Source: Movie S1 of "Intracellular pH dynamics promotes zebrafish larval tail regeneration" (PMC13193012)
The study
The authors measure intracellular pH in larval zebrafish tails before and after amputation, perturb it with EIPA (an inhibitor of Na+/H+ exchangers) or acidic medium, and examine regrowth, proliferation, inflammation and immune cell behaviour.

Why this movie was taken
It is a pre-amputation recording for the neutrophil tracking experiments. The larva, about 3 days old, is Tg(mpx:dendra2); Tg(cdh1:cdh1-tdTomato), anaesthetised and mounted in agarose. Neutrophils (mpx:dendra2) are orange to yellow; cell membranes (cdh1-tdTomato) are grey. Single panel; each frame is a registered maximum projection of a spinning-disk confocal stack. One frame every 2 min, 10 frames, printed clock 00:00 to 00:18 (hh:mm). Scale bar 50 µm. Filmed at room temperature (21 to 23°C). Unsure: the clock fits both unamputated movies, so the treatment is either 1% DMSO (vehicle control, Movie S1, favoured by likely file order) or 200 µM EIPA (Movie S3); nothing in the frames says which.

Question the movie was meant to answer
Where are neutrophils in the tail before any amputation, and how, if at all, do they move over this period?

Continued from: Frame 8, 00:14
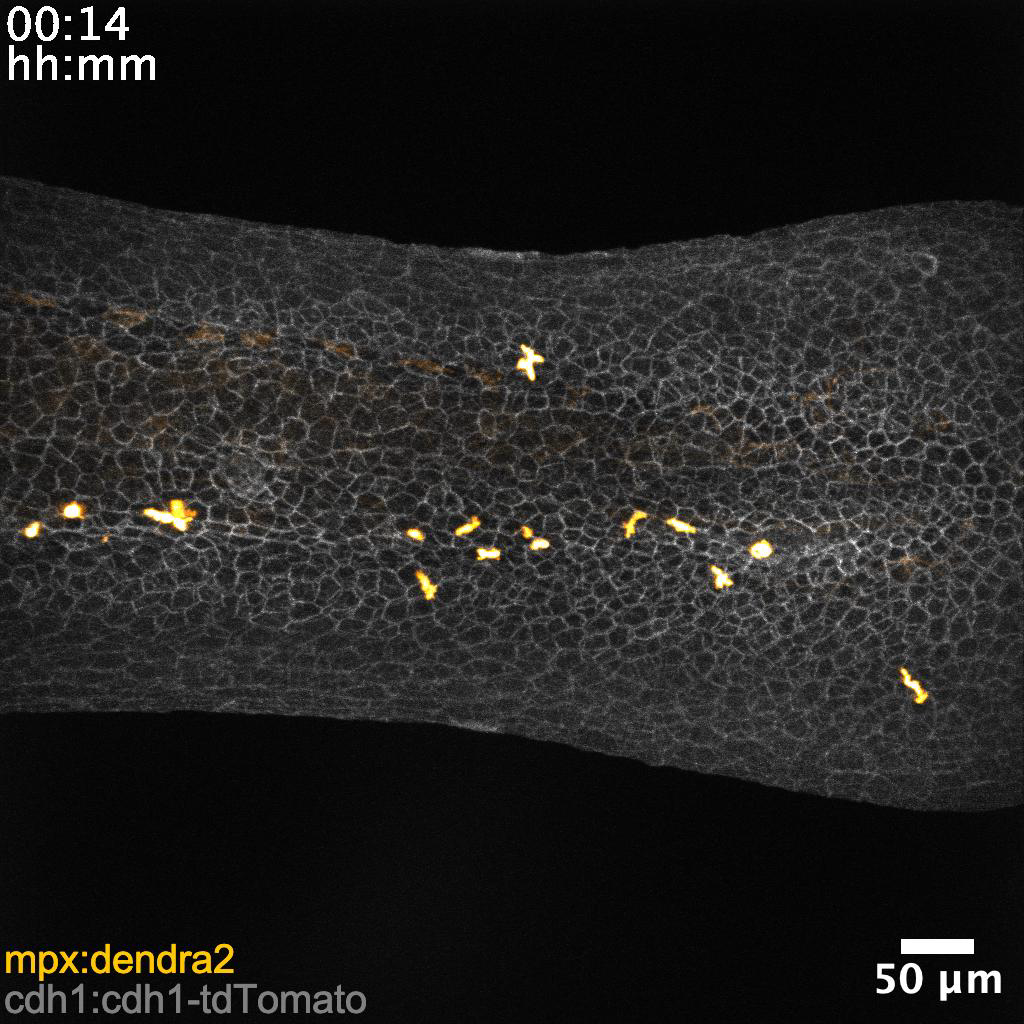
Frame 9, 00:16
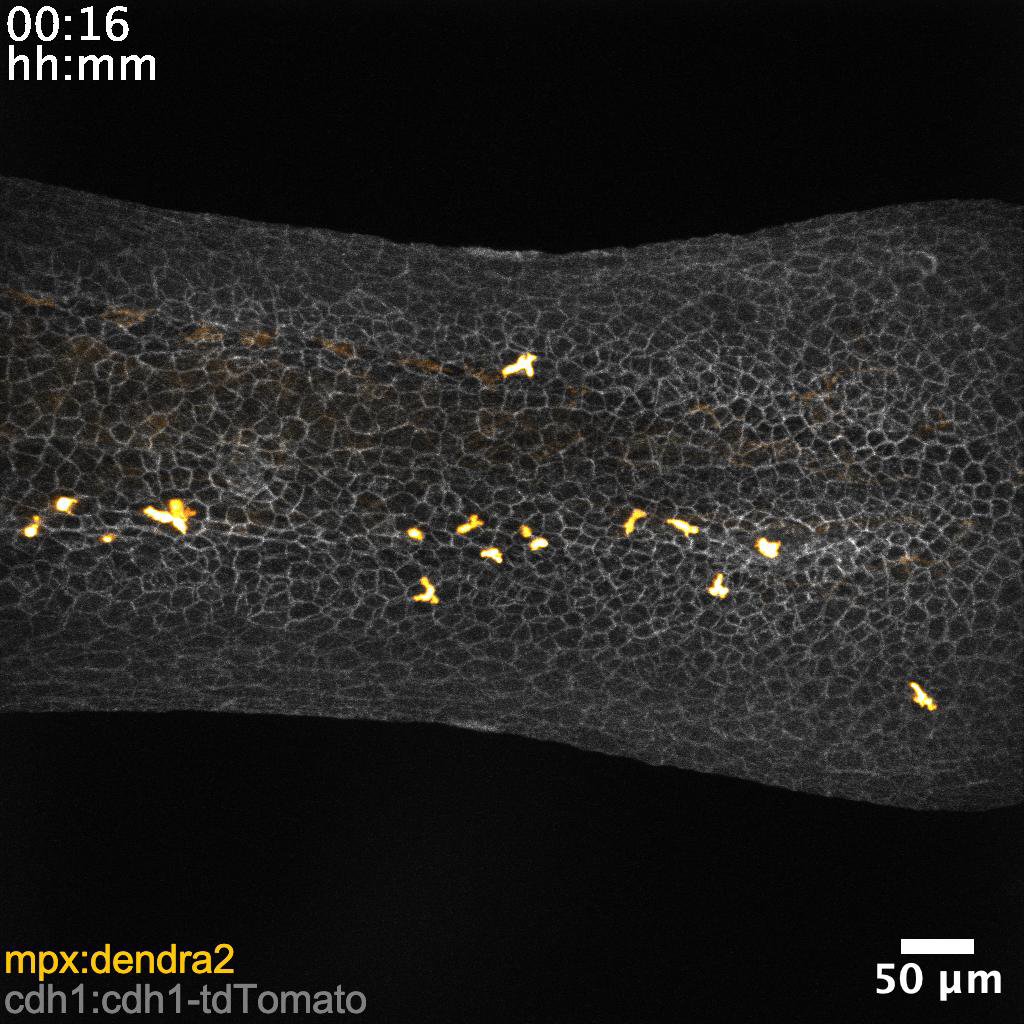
Neutrophils are still switching state independently, and the cell at the opposite muscle border now leaves its probing phase. Its several arms resolve into one dominant process reaching about 11 µm trunkward, with a forked rear, as expected if one actin-driven front has suppressed its competitors. The fin-fold neutrophil does the complementary step of its reversed run: its rear catches up by about 11 µm while its front gains only about 7 µm, so it shortens, probably through myosin contraction.

The once-dim mid-row cell trades its straight form for a fork and gains little ground, which looks like another pause to reorient. Near the tail tip, a three-lobed cell shifts about 6 µm finward, while the oscillating rod barely moves. The rounded distal cell becomes angular and shifts about 6 µm tailward, but no second cell separates from it, so the fate of the fast rod stays unresolved.

Near the trunkward end, a small spot brightens at the place where one faded early on, while the bright neutrophil beside it is still there. They are therefore probably two cells, the spot being one that stayed put and sank and rose in depth. The trunkward cluster and the skin stay in place.

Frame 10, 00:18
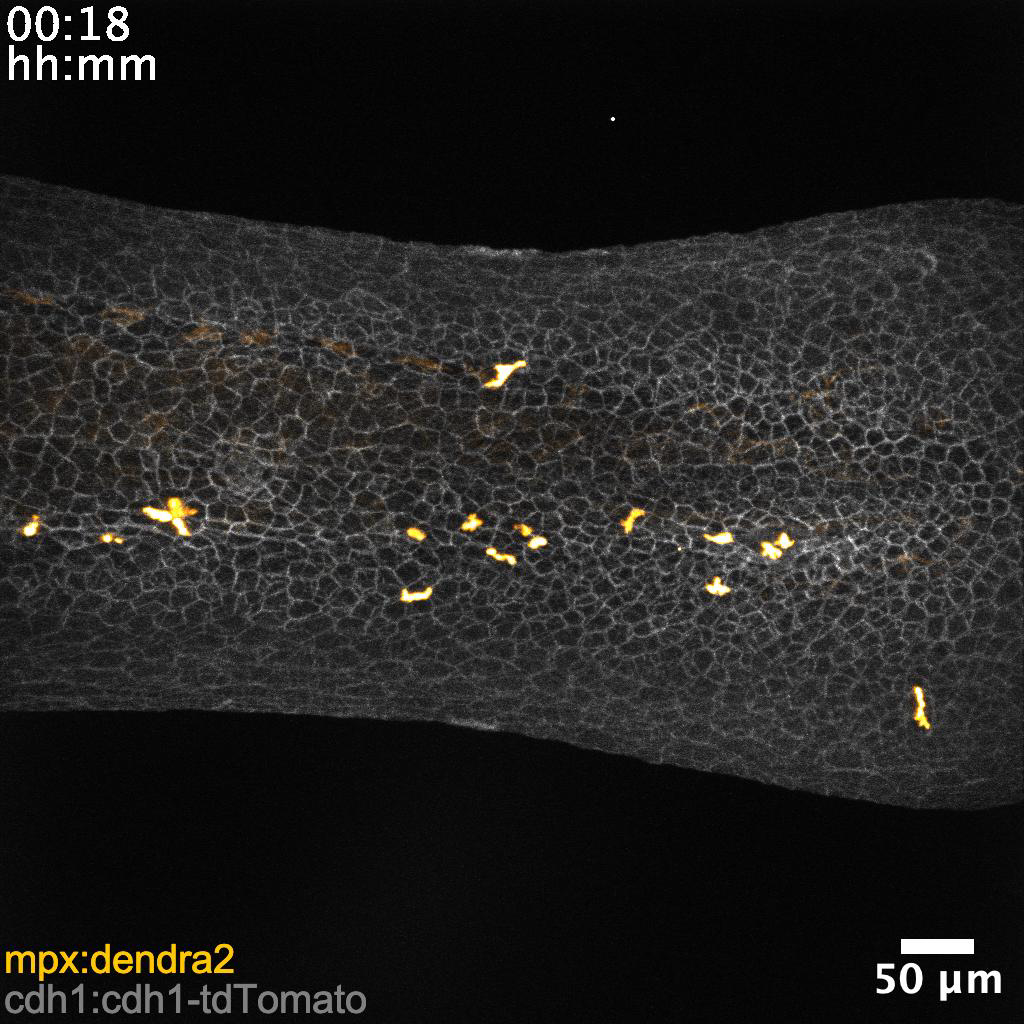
Neutrophils end the recording still running, reversing and meeting independently. The rounded distal body separates into two cells about 12 µm apart, so the fast rod had most likely stopped against its neighbour; this favours overlap over departure and shows another brief contact.

The oscillating rod reverses again, running about 25 µm tailward. The opposite-border cell follows its chosen front, which advances about 16 µm trunkward while its rear thins, stretching it to about 32 µm. The fin-fold neutrophil extends finward by about 14 µm with its rear nearly fixed, so extension again precedes rear retraction. The forked mid-row cell straightens and reaches about 9 µm trunkward. It is the cell first seen inside the muscle edge, so it has crossed the whole row and ends about 80 µm away in the fin fold.

A bright neutrophil near the trunkward end vanishes. Crawling out of the field would require over 20 µm/min, so entry into blood flow, loss from the imaged depth or overlap with a neighbour is likelier. With the trunkward cluster in place and the skin unbroken, the baseline is intermittent patrol, partly local and partly long-range, without a shared direction.

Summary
Neutrophils in the intact tail mostly line one muscle edge, probably the caudal hematopoietic and vascular region, while some crawl. About 17 or 18 are visible at both 00:00 and 00:18. A trunkward cluster reshapes in place throughout, and at least two single cells in mid-row also stay put. Others alternate between running with one dominant end and probing with several. Competition among actin-driven fronts, with myosin retracting the rear, would explain this, although neither protein is labelled; such competition is an established model for neutrophil polarity (PMC10553818).

The fin-fold cell shows the cycle best: it runs trunkward (00:00-00:08), branches (00:10), then reverses and ends about 12 µm from its start after a path of about 100 µm. The opposite case is a cell that starts inside the muscle edge, crosses the row, dims at 00:08-00:10 and ends about 80 µm away in the fin fold, with little backtracking. The fastest runs reach about 15 µm/min: a cell of the former pair (00:06-00:08) and the distal row cell (00:10-00:12), which probably stops against a neighbour (00:14) and separates by 00:18. The former pair meets and parts repeatedly.

Start-to-end comparison revises my earlier emphasis: steps look uncoordinated, yet several distal cells end trunkward of where they began. The E-cadherin-labelled skin stays continuous, so this motility needs no visible wound.

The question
The movie answers most of the question for this larva. Location is clear at 00:00: most neutrophils lie along the probable ventral muscle border, with one near the opposite border and one far out in the fin fold. Movement is also clear, but mixed: the cluster stays, the fin-fold cell goes out and back (00:00, 00:10, 00:18), and distal row cells and the opposite-border cell move net trunkward. Two cells move net finward, the row-crossing cell by about 75 µm and a distal row cell by about 30 µm (mostly 00:10-00:16). There is no single tail-wide direction, though a local bias remains possible.

The treatment can now be assigned. The skin-cell mosaic matches that of the DMSO larva filmed after amputation (Movie S2), whereas the EIPA pair of movies shows a different larva, so this is almost certainly the DMSO vehicle baseline (Movie S1). In S2 several neutrophils sit at the cut edge by 00:18, unlike the distal row end here, which empties. Ten frames of one larva, two-minute gaps and projected depth leave some identities uncertain, and one larva per treatment cannot show an effect of EIPA.

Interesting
1. Distal row cells and the opposite-border cell end roughly 50-90 µm trunkward, leaving the row's distal end empty, while one cell crosses about 80 µm into the fin fold. This could reflect local cues, tissue guidance or chance. The displacements are fairly sure; a shared cause is a weak guess. Tracking many larvae for hours in 3D with a vessel marker would test it.

2. The trunkward cluster stays put while distal cells roam. It may be a retention niche; in other zebrafish work, Cxcl12-Cxcr4 signalling retains neutrophils in hematopoietic tissue, and genetic knockdown of Cxcr4 signalling releases them (PMC6684839). The immobility is clear, the mechanism is not. Since some lone cells are just as still, staying put need not require a cluster. A vessel marker and Cxcr4 inhibition would test whether these cells release.

3. Contacts recur at a patch of small, E-cadherin-dense skin cells, where a compact neutrophil lies at 00:08-00:12 and a merged body at 00:14-00:16. The patch may be a neuromast that neutrophils visit, or the overlap may be accidental. A clearer rosette, more typical of a neuromast, lies nearer the trunk and has no neutrophil on it, which weakens a general attraction. Confidence is low. A neuromast marker, depth-resolved stacks and neuromast ablation with recovery before imaging could separate these.

